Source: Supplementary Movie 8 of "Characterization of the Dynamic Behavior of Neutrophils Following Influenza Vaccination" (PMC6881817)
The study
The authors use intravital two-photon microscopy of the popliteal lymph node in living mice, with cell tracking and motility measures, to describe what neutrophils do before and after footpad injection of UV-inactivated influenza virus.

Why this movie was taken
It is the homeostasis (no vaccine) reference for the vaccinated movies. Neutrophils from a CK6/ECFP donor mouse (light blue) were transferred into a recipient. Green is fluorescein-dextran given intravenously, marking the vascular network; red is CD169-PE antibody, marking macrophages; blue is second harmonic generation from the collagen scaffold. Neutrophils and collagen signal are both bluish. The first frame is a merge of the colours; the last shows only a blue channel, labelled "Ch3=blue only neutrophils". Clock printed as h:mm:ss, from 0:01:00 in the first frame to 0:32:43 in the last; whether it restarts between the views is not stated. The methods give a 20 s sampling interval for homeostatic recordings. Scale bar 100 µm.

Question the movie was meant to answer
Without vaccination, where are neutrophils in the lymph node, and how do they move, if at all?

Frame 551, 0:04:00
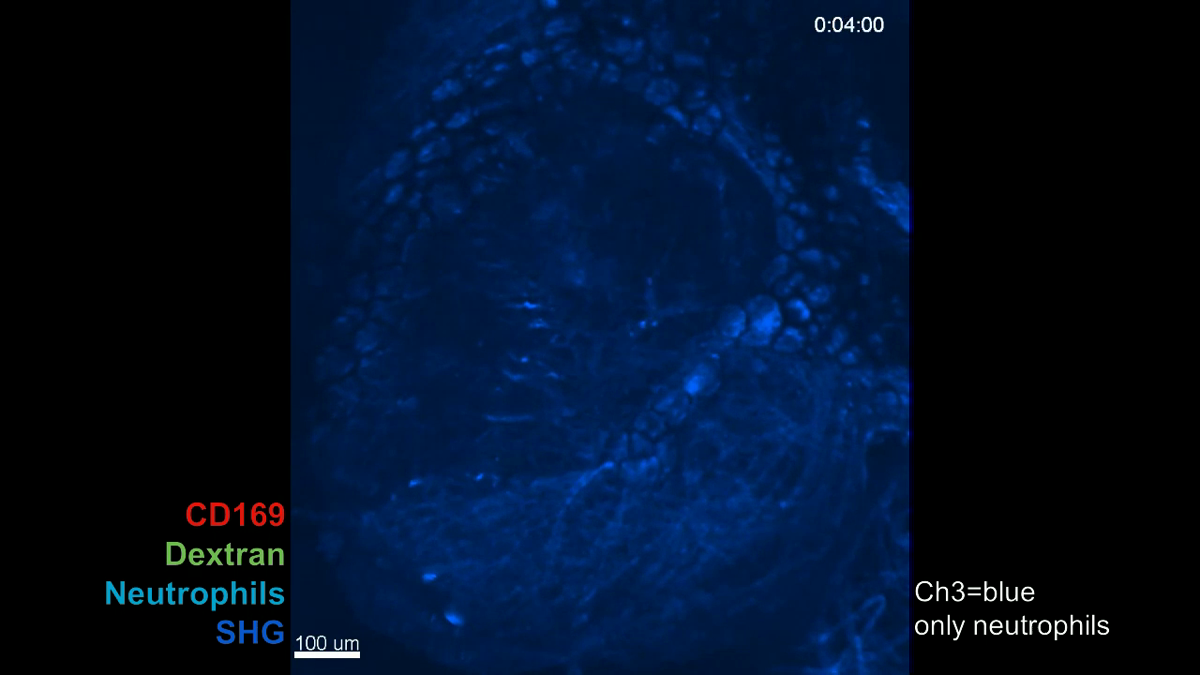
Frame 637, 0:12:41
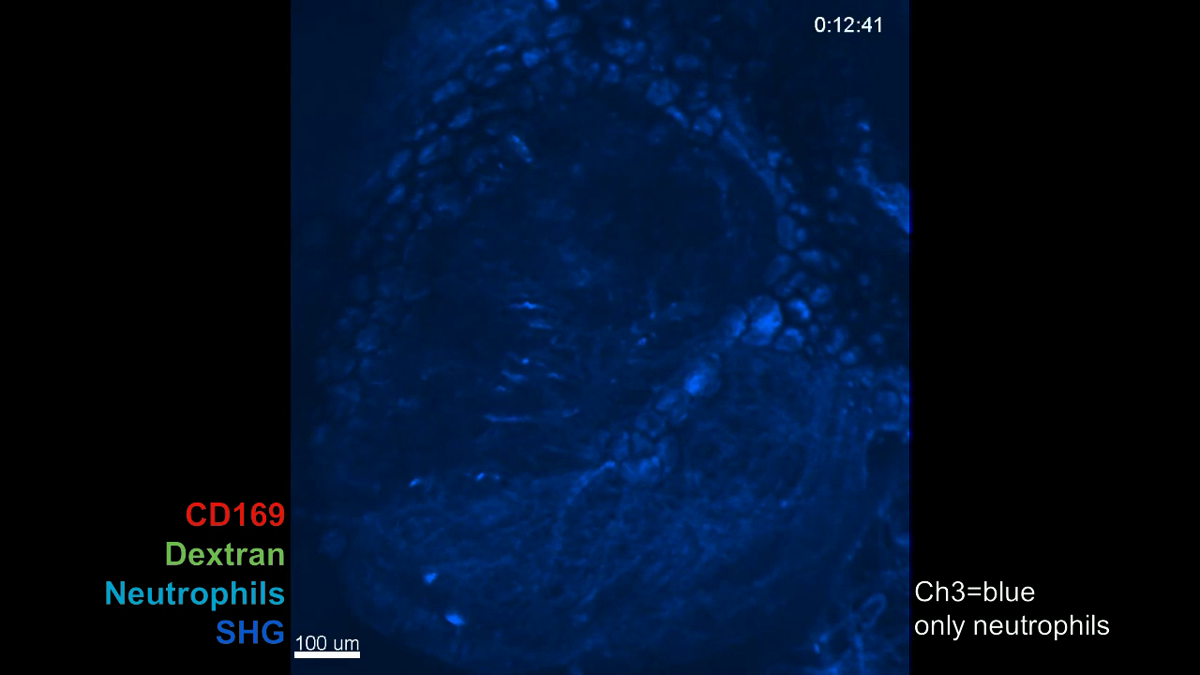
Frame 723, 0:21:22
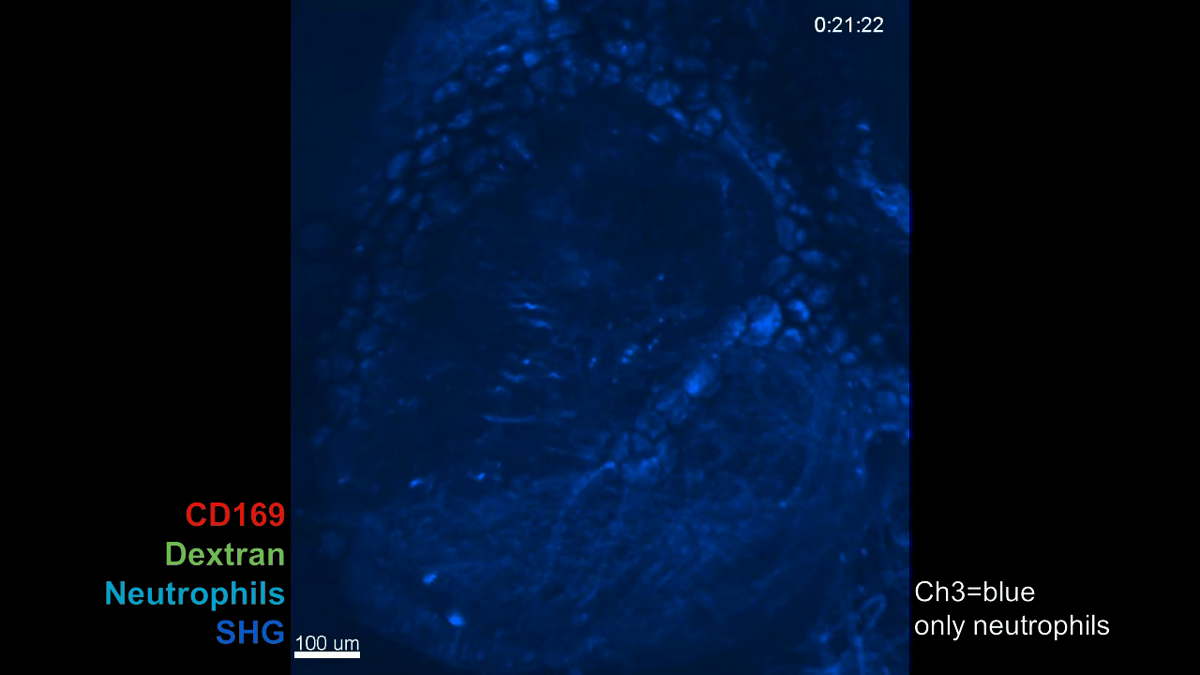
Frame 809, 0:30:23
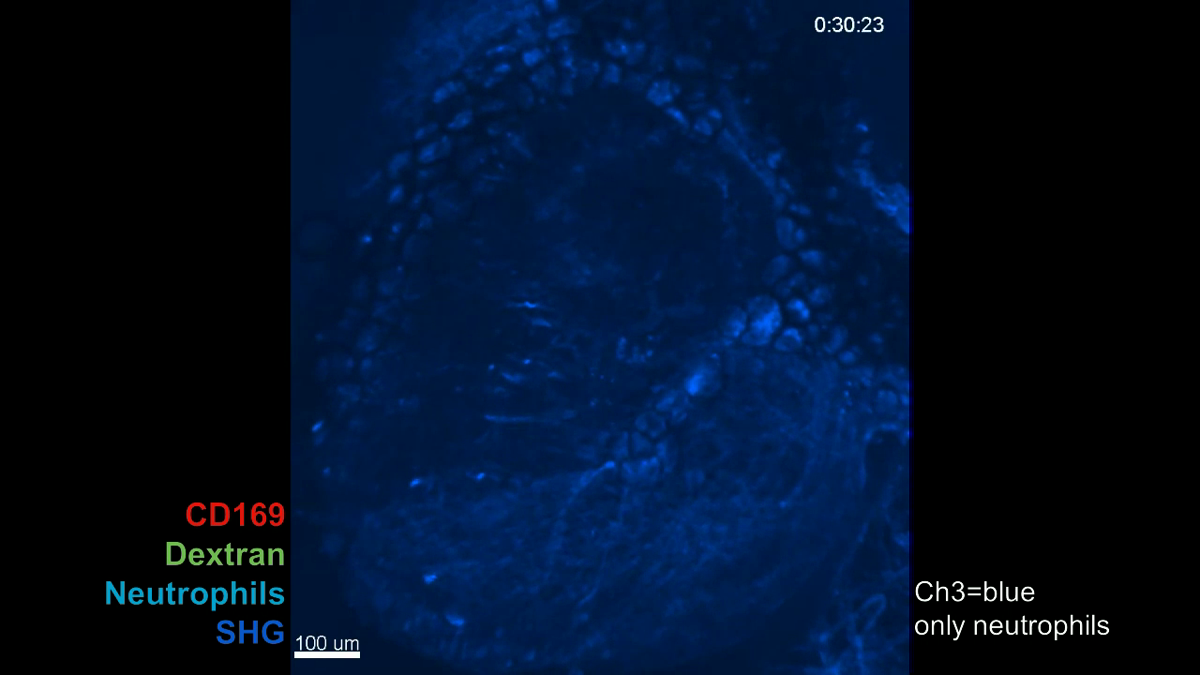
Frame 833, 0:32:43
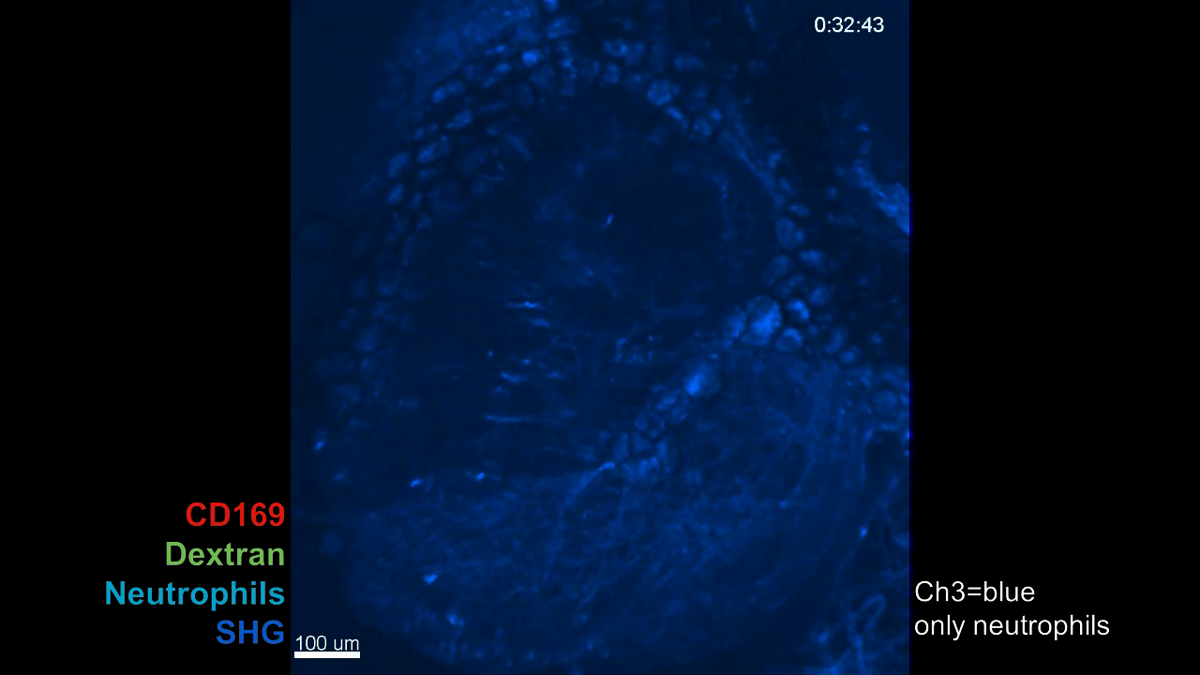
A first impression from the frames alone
Neutrophils build up and stay beside one stretch of a resting-node venule. Seen: a few bodies at the branch point become a loose group on and beside the trunk by about 0:09-0:17, and several remain next to the dextran-filled lumen until 0:32:43. No comparable moving group forms along the other vessels. Inference: this may be a favoured exit site where neutrophils linger in the venule wall or perivascular sheath before dispersing, even without vaccine. Established: lymphocytes use such sites at high endothelial venules. No wall crossing is resolved, and the view is projected over depth.

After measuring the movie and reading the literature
Neutrophils gather outside one unvaccinated lymph-node venule stretch
In one mouse lymph node that had received no vaccine, labelled neutrophils built up beside a short stretch of one small vein and lingered there to the end of the film, but the film does not show that they left the blood at that point.

This paper describes neutrophils in an unvaccinated lymph node as mostly flowing in blood. The question was whether some instead collect beside one venule in its homeostasis movie, and whether they leave the blood there.

The build-up is real, in one group, at one stretch, in one node. Early on, a few labelled bodies lie over the trunk. From about 6 min bodies appear at its lower-right edge, then beyond it; by 13-21 min they form a loose group that persists as an arc to the end. The outside count rises from 0 to 5.5 spots per frame, then holds near 3.6. The opposite side never exceeds 1. The site gains 3.62 spots per frame, against 0.97 for the best of 990 perivascular discs away from it. The upper trunk, with about half the lumen cells, has 0.28 outside late on, against 3.93 here. Drift is at most 0.3 pixels.

Exit at this stretch is not shown. Only 2 of 14 outside tracks start on the lumen, 7 start within 2-8 um and 5 farther away; outward transitions (2-3) are no more frequent than inward ones (2-4) across nine settings. Crowding and 20 s steps could hide crossings, so exit is not excluded. Distance from the wall depends on where the lumen edge is drawn. A mid/left venule box holds as many outside spots, but they were present from the start and are probably collagen. There is no lumen-like dextran under the main group, although a fine capillary lies 18-25 um out.

My reading, as inference, is that most bodies lie outside the lumen (0.7), perhaps having left nearby (0.5); a favoured site is less likely than not (0.25). Convergence from tissue and depth projection remain open. "Resting" is also qualified: Methods give footpad antibody 3 h before imaging, and laser damage can draw neutrophils into nodes.

The paper does not report the group. Supplementary Figure 2 shows this node with 19 tracks, none visible in it, and no arrested cells; hotspots and HEV contact are shown only after vaccination. Nearest in print, Lok et al. already show neutrophils entering unstimulated nodes through high endothelial venules; lymphocyte hot spots there are known, as are neutrophil exit sites in inflamed tissues. What is left is a single lingering, one-sided group at baseline: a new case of a known kind, useful mainly as a caution about the "mostly flowing" summary.

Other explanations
1. Arrival from elsewhere: cells already in tissue, or at another depth, converge beside the venule. For: 12 of 14 outside tracks do not start on the lumen, 5 start more than 8 um away, and inward transitions equal outward ones. Against: the earliest outside bodies lie along the lumen edge and then move out. 0.25.
2. Depth projection: cells above or below the trunk, in an unfilled vessel, or in the fine capillary 18-25 um out. For: inward transitions and dependence on the lumen outline. Against: no lumen-like dextran under the main group. 0.25.
3. Preparation effect: surgery, laser, or footpad anti-CD169 3 h before imaging. For: laser damage raises nodal neutrophils in Lok et al.. Against: they saw no increase in baseline imaging, and no damage focus is evident here. Not testable here; 0.35 that it contributes, compatible with the others.
4. Focus drift, bleaching or display. For: dextran dims late. Against: most build-up precedes it, other vessels dim too, and spots elsewhere are flat after the first bin. 0.03.
5. Collagen signal, autofluorescent cells or donor monocytes. Against the first two: bodies are absent at first and move. Donor purity was not found in the passages read. 0.07.
6. Small swarm. For: compact rosette at 13-21 min. Against: no further growth; 5.5 falls to about 3.6. 0.1.

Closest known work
Nearest: PMC6754587 (Lok 2019; opened). Neutrophils, including transferred ones, enter unstimulated popliteal nodes via HEVs and crawl at 5.8-6.5 um/min. Same: resting node, venule, slow cells outside it. Left as new: only a one-sided build-up that lingers beside one stretch; the passages read do not describe that.
PMC9715433 (Choe 2021; opened): T- and B-cell hot spots and perivascular-channel crawling at popliteal-node HEVs. Differs: lymphocytes, with resolved wall crossing.
PMC4785224 (opened): neutrophil exit ramps at HEVs in TNF-inflamed omentum. Differs: inflamed, not a node.
PMC9672103 (opened): neutrophil hotspots near mast cells in TNF-stimulated cremaster. Differs: inflamed muscle.
PMC6881817 (source; opened): nodal venule hotspot after vaccination only.
PMC8231499 (search listing only): lymph-derived neutrophils stay in sinuses of resting nodes.

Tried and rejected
First detector too permissive, and its baseline absorbed the cluster; replaced in a check. Thumbnail scale 1.34 um/px corrected to 1.54. Back-tracing outside tracks to the lumen: 2 of 14, so it does not support exit. Outward versus inward transitions: 2-3 vs 2-4, no net direction. Disc ranking repeated without the site's own discs, because the earlier percentile included them. A dextran plateau under the cluster was not found, but a fine capillary 18-25 um out was. Movie 4 by eye gave no clear counterpart; Movie 5 has no vessel label.

